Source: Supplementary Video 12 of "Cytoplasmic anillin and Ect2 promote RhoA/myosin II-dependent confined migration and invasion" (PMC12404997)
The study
The authors ask whether anillin, a scaffold protein that binds actin, myosin and RhoA, and Ect2, an activator of RhoA, have a role in how tumour cells move through confined spaces, using microchannels, gels, mice and chick embryos.

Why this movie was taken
It belongs to the chick embryo tests. Human HT-1080 fibrosarcoma cells were injected into blood vessels of the chorioallantoic membrane of shell-less embryos, left for days to form colonies, then imaged live by confocal microscopy (projections, ×10). Left: cells expressing normal GFP-anillin and HA-Ect2 ("ANLN/Ect2(WT)"). Right: cells expressing GFP-anillin lacking its nuclear localization, myosin- and actin-binding regions, plus HA-Ect2 mutated in the domain that activates RhoA ("ANLN-d3/Ect2-DHmut"). Top: mCherry (red, labels the cells) with GFP (green, the anillin construct); bottom: GFP only. HA-Ect2 is not visible. One frame per 20 min, 0 to 460 min. Scale bar 50 µm.

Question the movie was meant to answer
How do the arrangement and movement of the tumour cells compare between the two cell lines over time?

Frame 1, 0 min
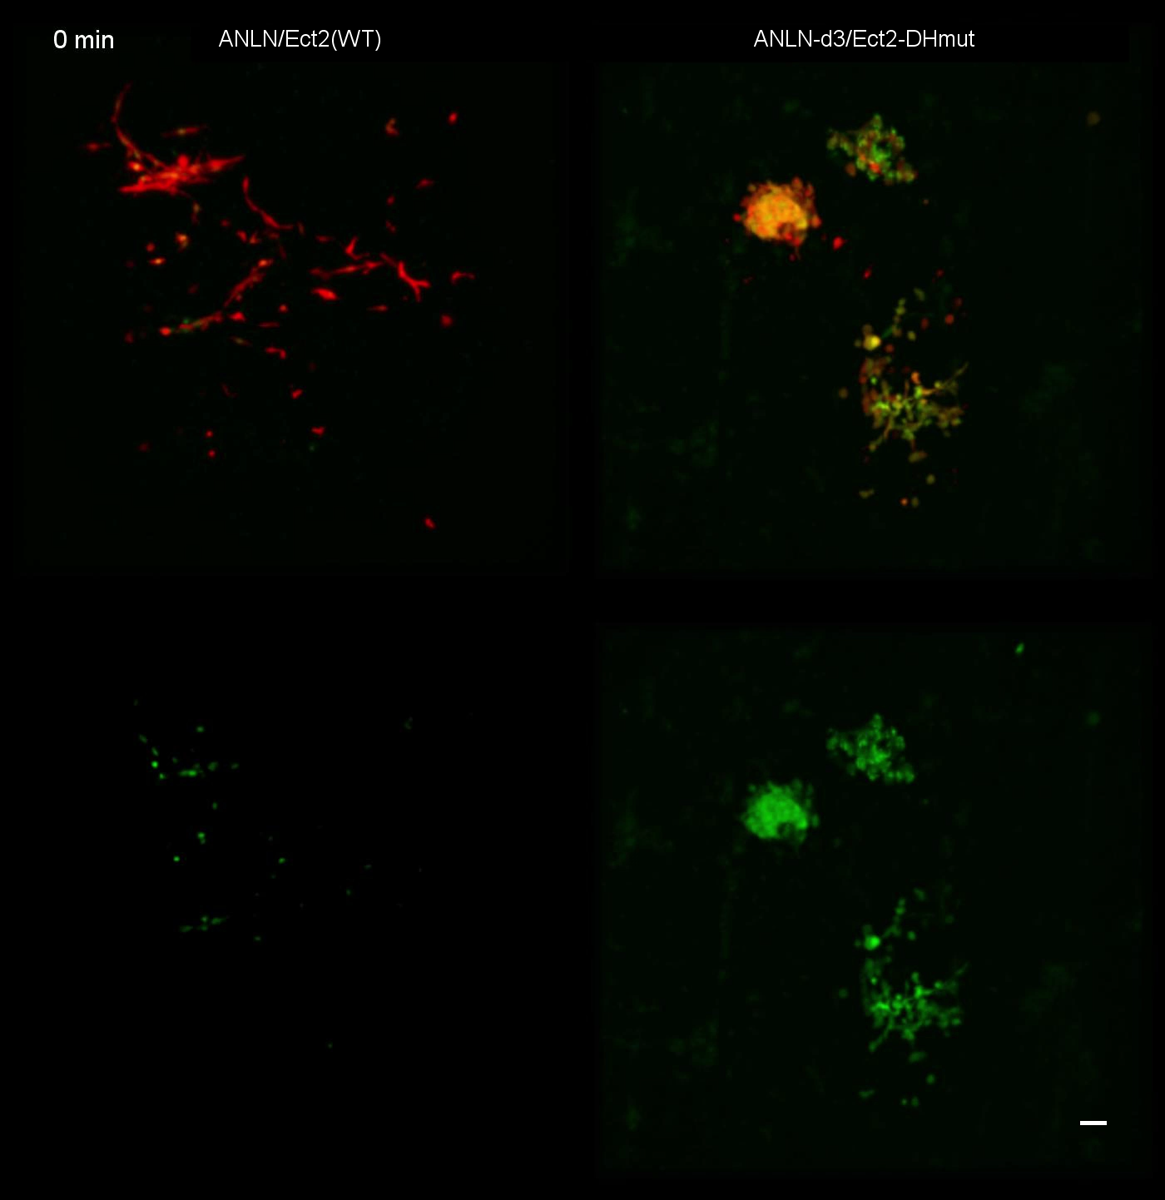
These human fibrosarcoma cells have settled in the chick chorioallantoic membrane, a thin, vessel-rich tissue where an arrested cell must squeeze out of a capillary and through collagen-rich stroma to spread. In dividing cells, Ect2 activates RhoA and anillin ties RhoA to actin and myosin to build the contractile ring; between divisions both proteins are held mostly in the nucleus. The experiment asks whether the same module also powers migration, by comparing intact proteins with an anillin that cannot enter the nucleus or bind actomyosin, paired with an Ect2 that cannot activate RhoA.

The two populations already differ after days of growth. Wild-type cells are dispersed over several hundred micrometres as single cells and end-to-end strands, many spindle-shaped, probably aligned along vessels or matrix fibres, with one dense elongated bundle. Their GFP-anillin forms small spots within larger mCherry-filled bodies, as expected for nuclear protein, although many cells show none and this panel's background is cut to black, which would hide a weak cytoplasmic pool. Mutant cells remain mostly in three clusters: one compact, one looser and one branched, with few outliers. Their GFP fills much of the cell bodies, consistent with the lost nuclear localization.

This suggests poorer dispersal by mutant cells, but one frame cannot separate slow movement from differences in seeding, survival or local tissue; the coming hours test motility directly.

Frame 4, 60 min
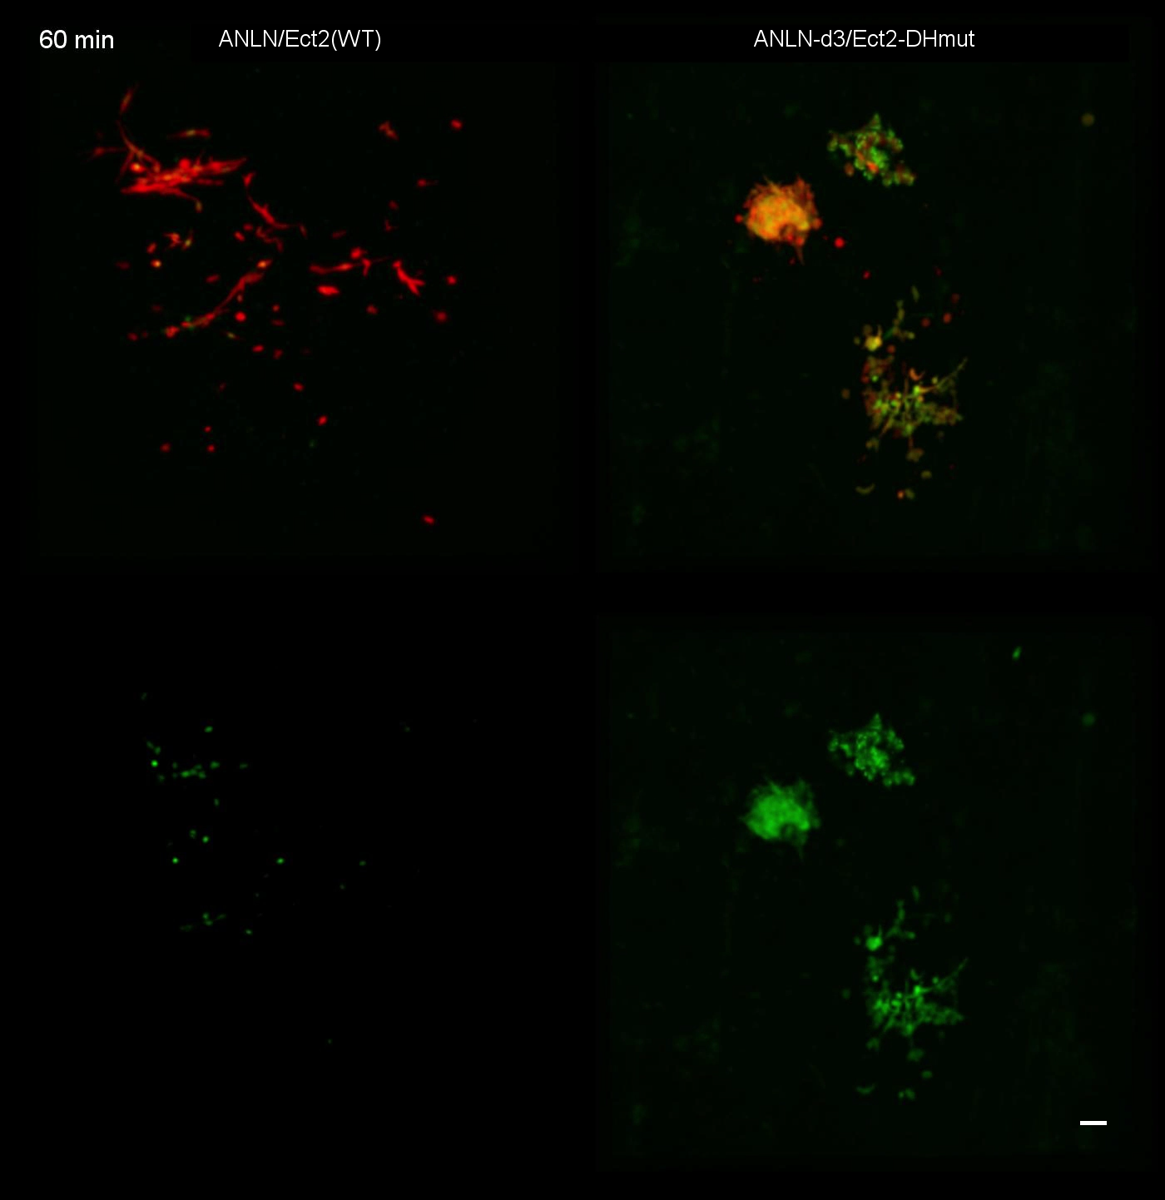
The wild-type cells are actively migrating. One isolated cell moves steadily towards a nearly stationary pair, covering roughly 40 µm in the hour, so whole-tissue drift cannot explain it. Others cycle between spindle and rounded forms: a long cell at the outer edge shortens into a compact body, and another elongates, then rounds. Such elongation and retraction fits protrusion followed by actomyosin-driven rear contraction, though contractility is not measured here. Some strands open gaps as their cells shorten or separate, suggesting loosely associated individuals. The dense bundle's core stays in place, but the outermost cell of its curved arm pulls away by 60 min, so the bundle can shed cells. GFP-anillin remains mostly in compact spots, so any small cortical pool is not resolved.

The mutant clusters keep their positions and broad outlines, and nearby outliers barely shift. Yet the compact cluster grows short spikes at its rim, and a peripheral cell below the branched cluster bends and elongates. Mutant cells can therefore still protrude and change shape; their deficit may lie in turning protrusion into net movement, but one hour is too short to be sure.

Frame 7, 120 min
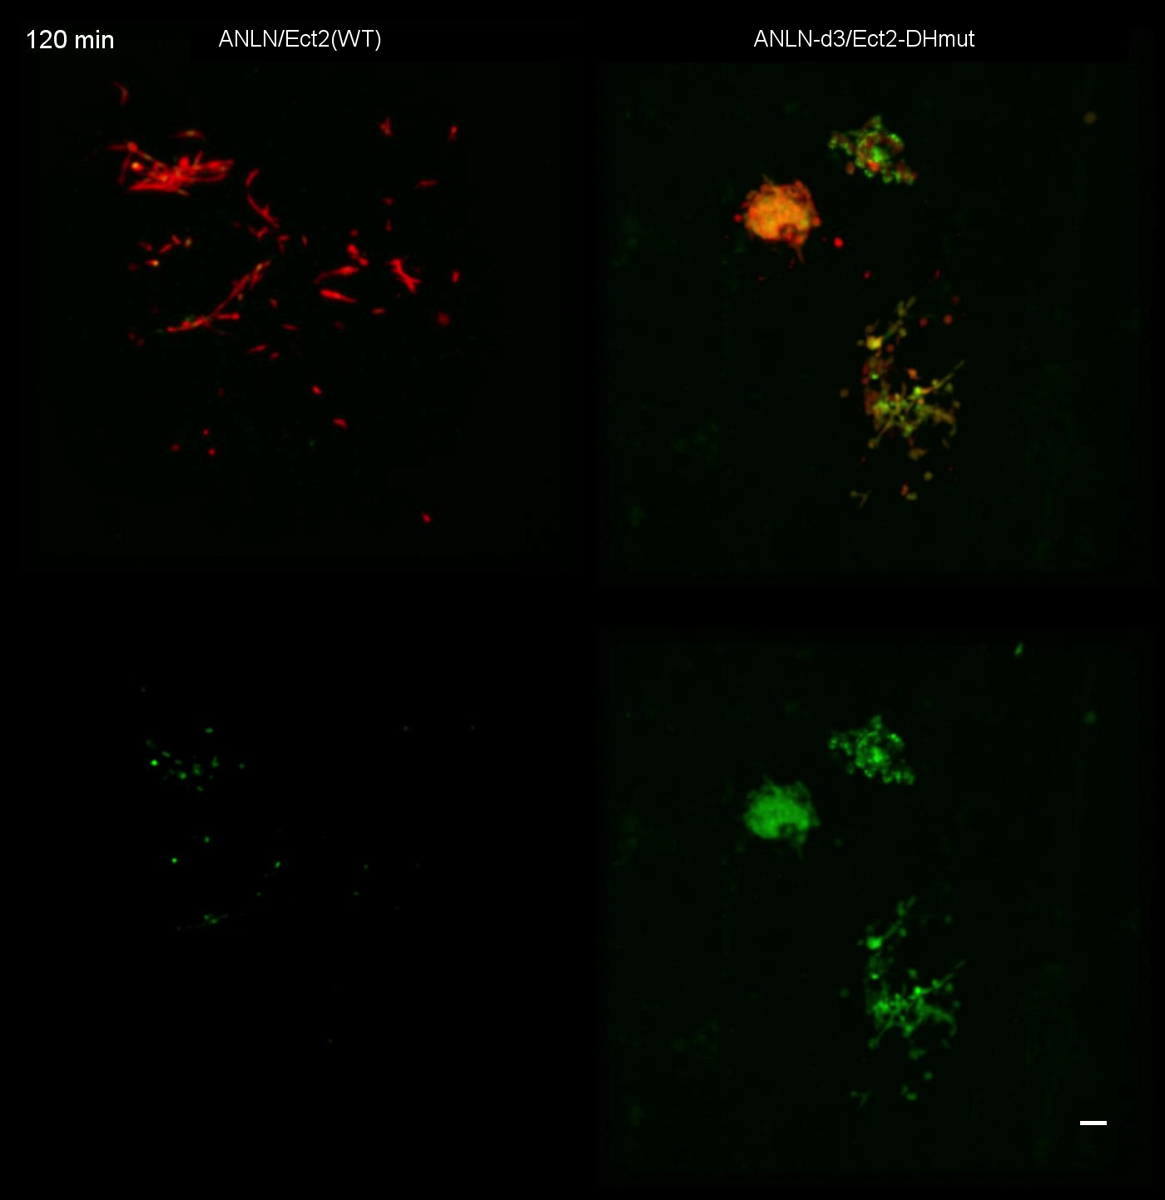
The wild-type cells keep migrating, and the cells in motion become polarised. Two isolated cells in the sparse area travel in the same direction, each about 30–35 µm in the hour, and are stretched along their path for part of the journey. Nearby cells hardly move, so this is locomotion rather than tissue drift; the shared heading suggests a common track or cue. Elsewhere, a rounded cell gradually becomes a long spindle, and another beside the long strand elongates until it abuts it, perhaps following the same vessel or fibre. Rounded cells are therefore not simply inactive. The dense bundle's core stays anchored while its ends shorten: the cell freed from its arm stays apart, and a cell hanging from its side on a thin process is drawn back in, its GFP-anillin spot, presumably the nucleus, travelling about 40 µm towards the bundle.

The mutant clusters remain in place, and nearby outliers show almost no displacement. The crescent-shaped cell below the branched cluster remodels into a branched form almost on the spot. This strengthens the idea that mutant cells can extend processes but rarely convert them into translocation, probably because they lack RhoA-driven contraction, although local confinement could contribute.

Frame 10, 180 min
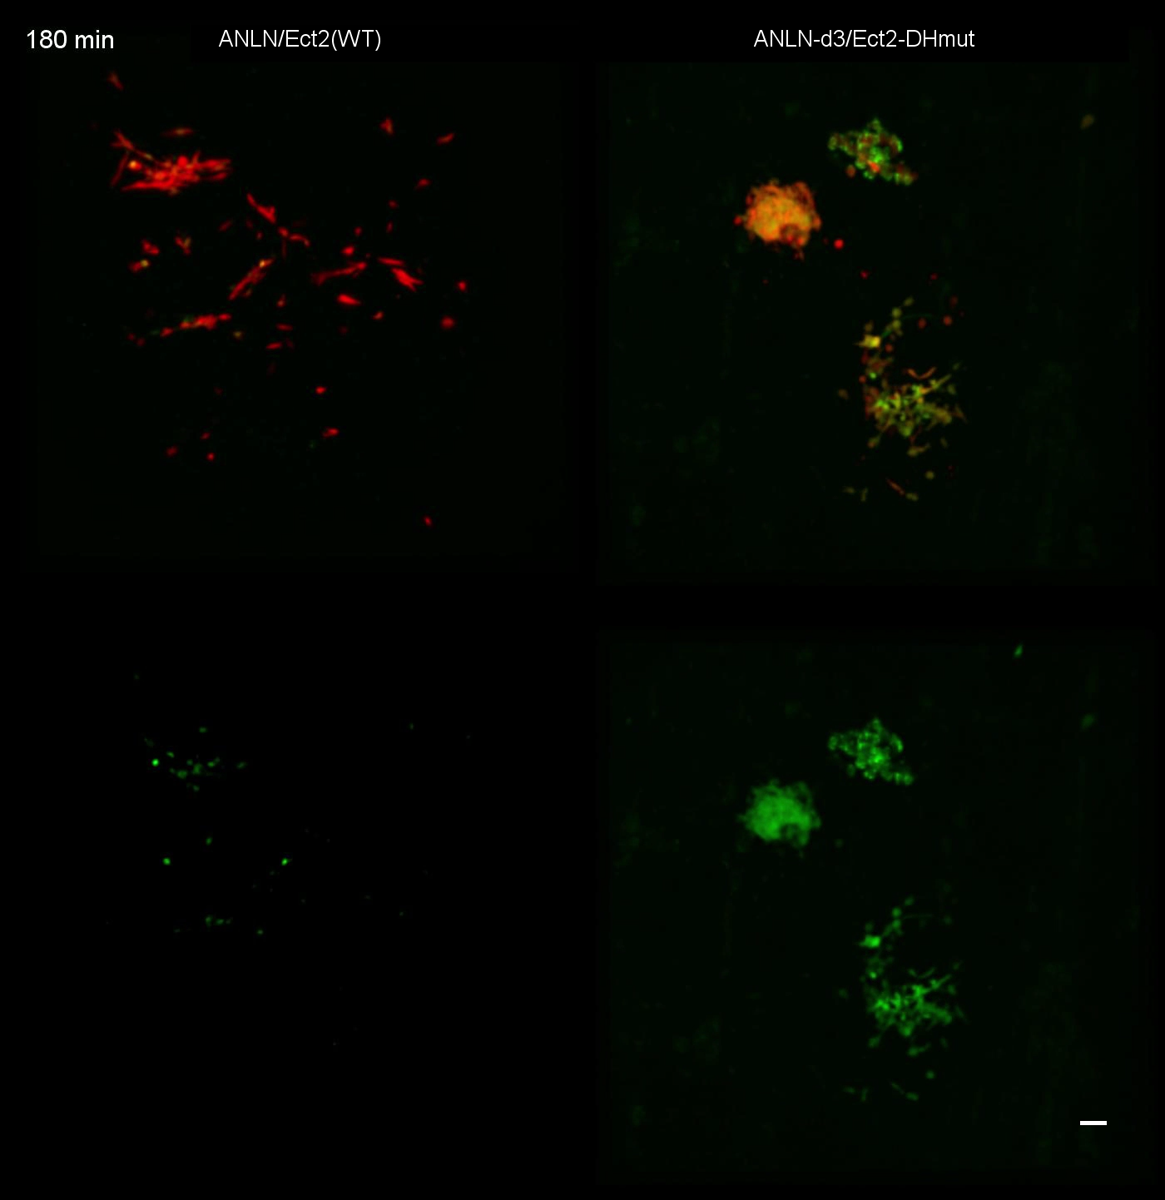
The wild-type cells are advancing largely by pulling up their rears. A central spindle draws in its trailing end by roughly 35 µm while its front gains far less, and the curved cell near the middle shortens as its far end retracts towards its neighbours. This fits actomyosin shortening behind an anchored front; in other cells moving through 3D matrix, Ect2 activates RhoA at the rear to drive exactly this step (PMC6863396). The long strand breaks into two segments early in the hour and stays broken, and a slender cell separates from its partner, so these contacts are dispensable. The two isolated travellers no longer share a heading: one has stalled while the other elongates, then turns sideways, which weakens my suggestion of a common track.

The mutant clusters remain in place and nearby outliers barely move, but they are not inert. The compact cluster withdraws a prominent rim spike. Below the branched cluster, a rounded mCherry-bright cell stretches into an oblique spindle, and the branched form resolves into two bodies joined by a thin thread. Mutant cells therefore both extend and retract, so their retraction is not abolished; it may be too weak or poorly coordinated with adhesion to carry the cell body.

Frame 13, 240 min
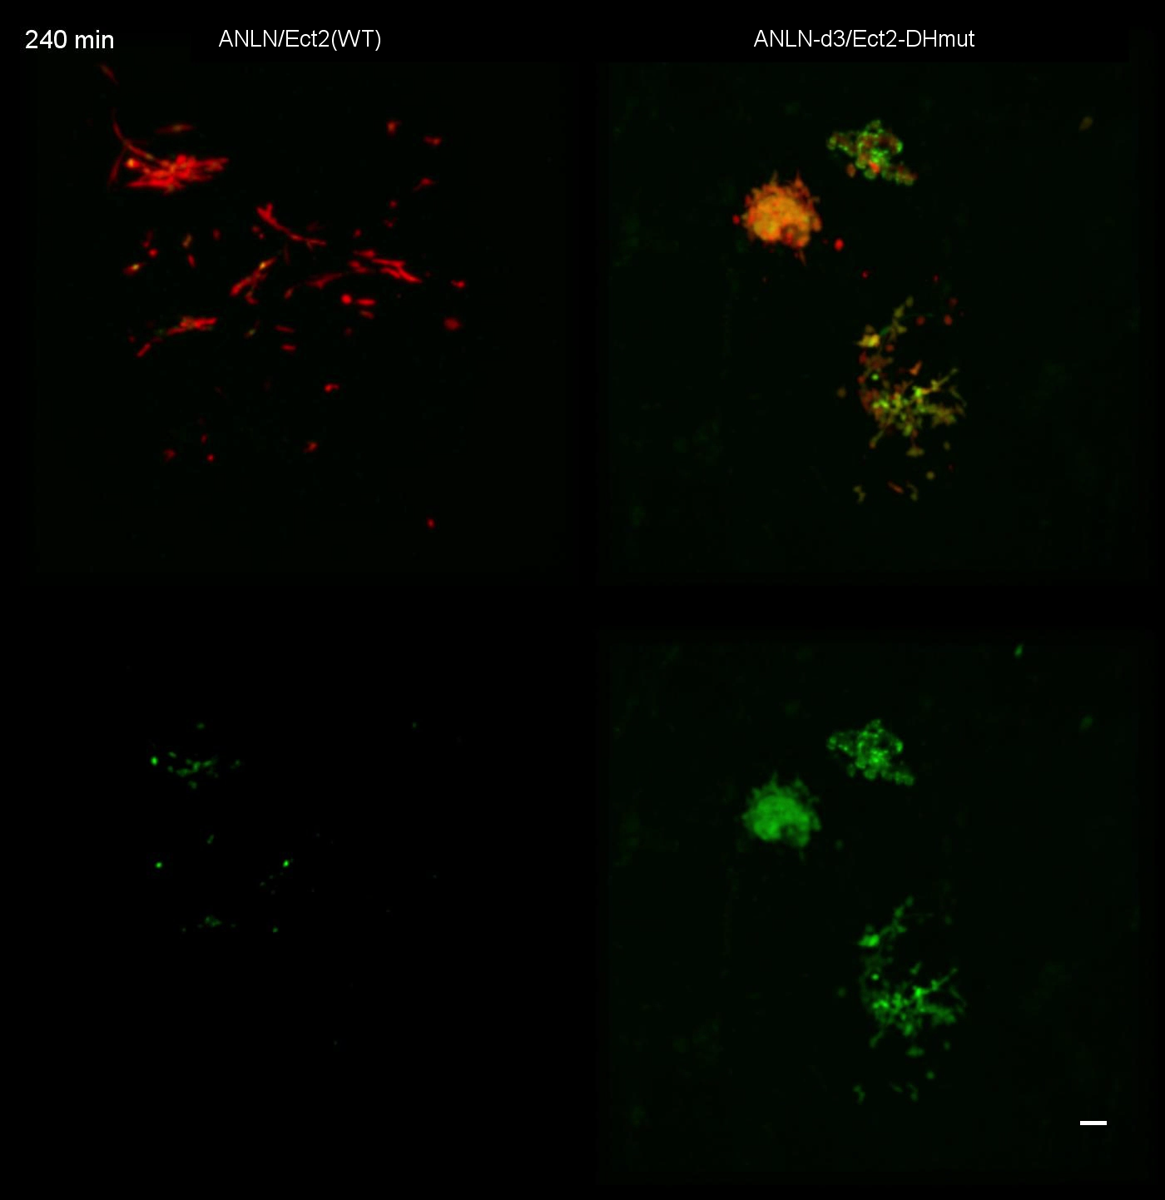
The wild-type cells keep relocating individually while their strands break and re-form. The two isolated travellers now move apart, one covering about 45 µm and the other about 20 µm the opposite way, past neighbours that stay put. This argues further against a shared directional cue. At the outer end of the long strand, a cell parts from it by about 200 min, stretches into a spindle pointing away and moves roughly 50 µm, probably following a fibre or vessel. The dense bundle gains a long curved extension, so its edge can remodel although its core is anchored. The curved cell near the middle parts from its neighbour, then regains contact. The spindle that pulled in its rear last hour lengthens and resolves into one rounded and one elongated cell; with no clear rounding beforehand, two overlapping cells separating seems likelier than division.

The mutant cells still protrude without dispersing. The compact cluster grows more spikes around its rim, and rounded cells in the branched cluster's upper arm stretch into a more continuous chain, yet all three clusters hold position. This strengthens the case for a defect in translocation rather than protrusion.

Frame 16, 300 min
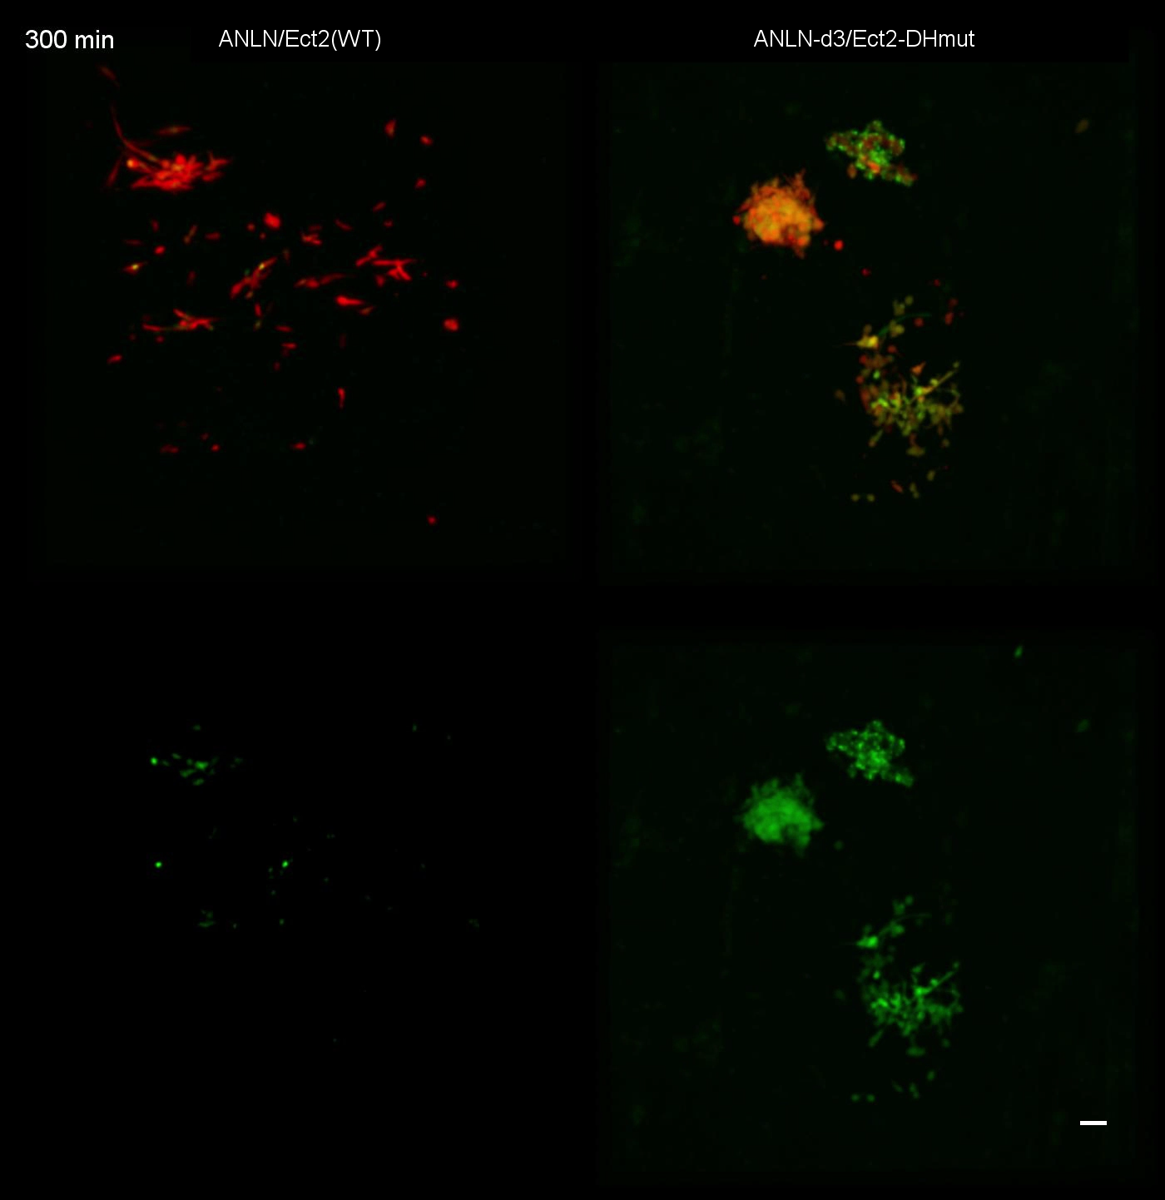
The wild-type cells continue to leave their groups by retracting and letting go of neighbours. In the central chain, the contact breaks early in the hour. The larger cell first thickens while keeping a tapering tail, then withdraws it and ends rounded, consistent with actomyosin-driven rear retraction. The spindle already freed from the long strand shortens, its body moving about 55 µm further outward, while another cell of that strand sends out a long process in the same general direction. The two travellers each cover roughly 25 µm on nearly opposite headings, although the gap between them widens by only about 10 µm. The rounded and elongated pair come back into contact, which again fits two overlapping cells rather than division. The dense bundle's core remains anchored.

The mutant cells cycle through shapes with little net gain. The chain in the branched cluster's upper arm parts into two groups of rounded bodies, partly reversing the previous hour's elongation, while the bright cell at the arm's base begins to send out a spike. The compact cluster's rim spikes rearrange. Below, the bent form becomes two rounded bodies; two linked bodies were already there around 160–220 min, so separation is likelier than division. All three clusters hold position, strengthening the case that shape change is poorly coupled to translocation.

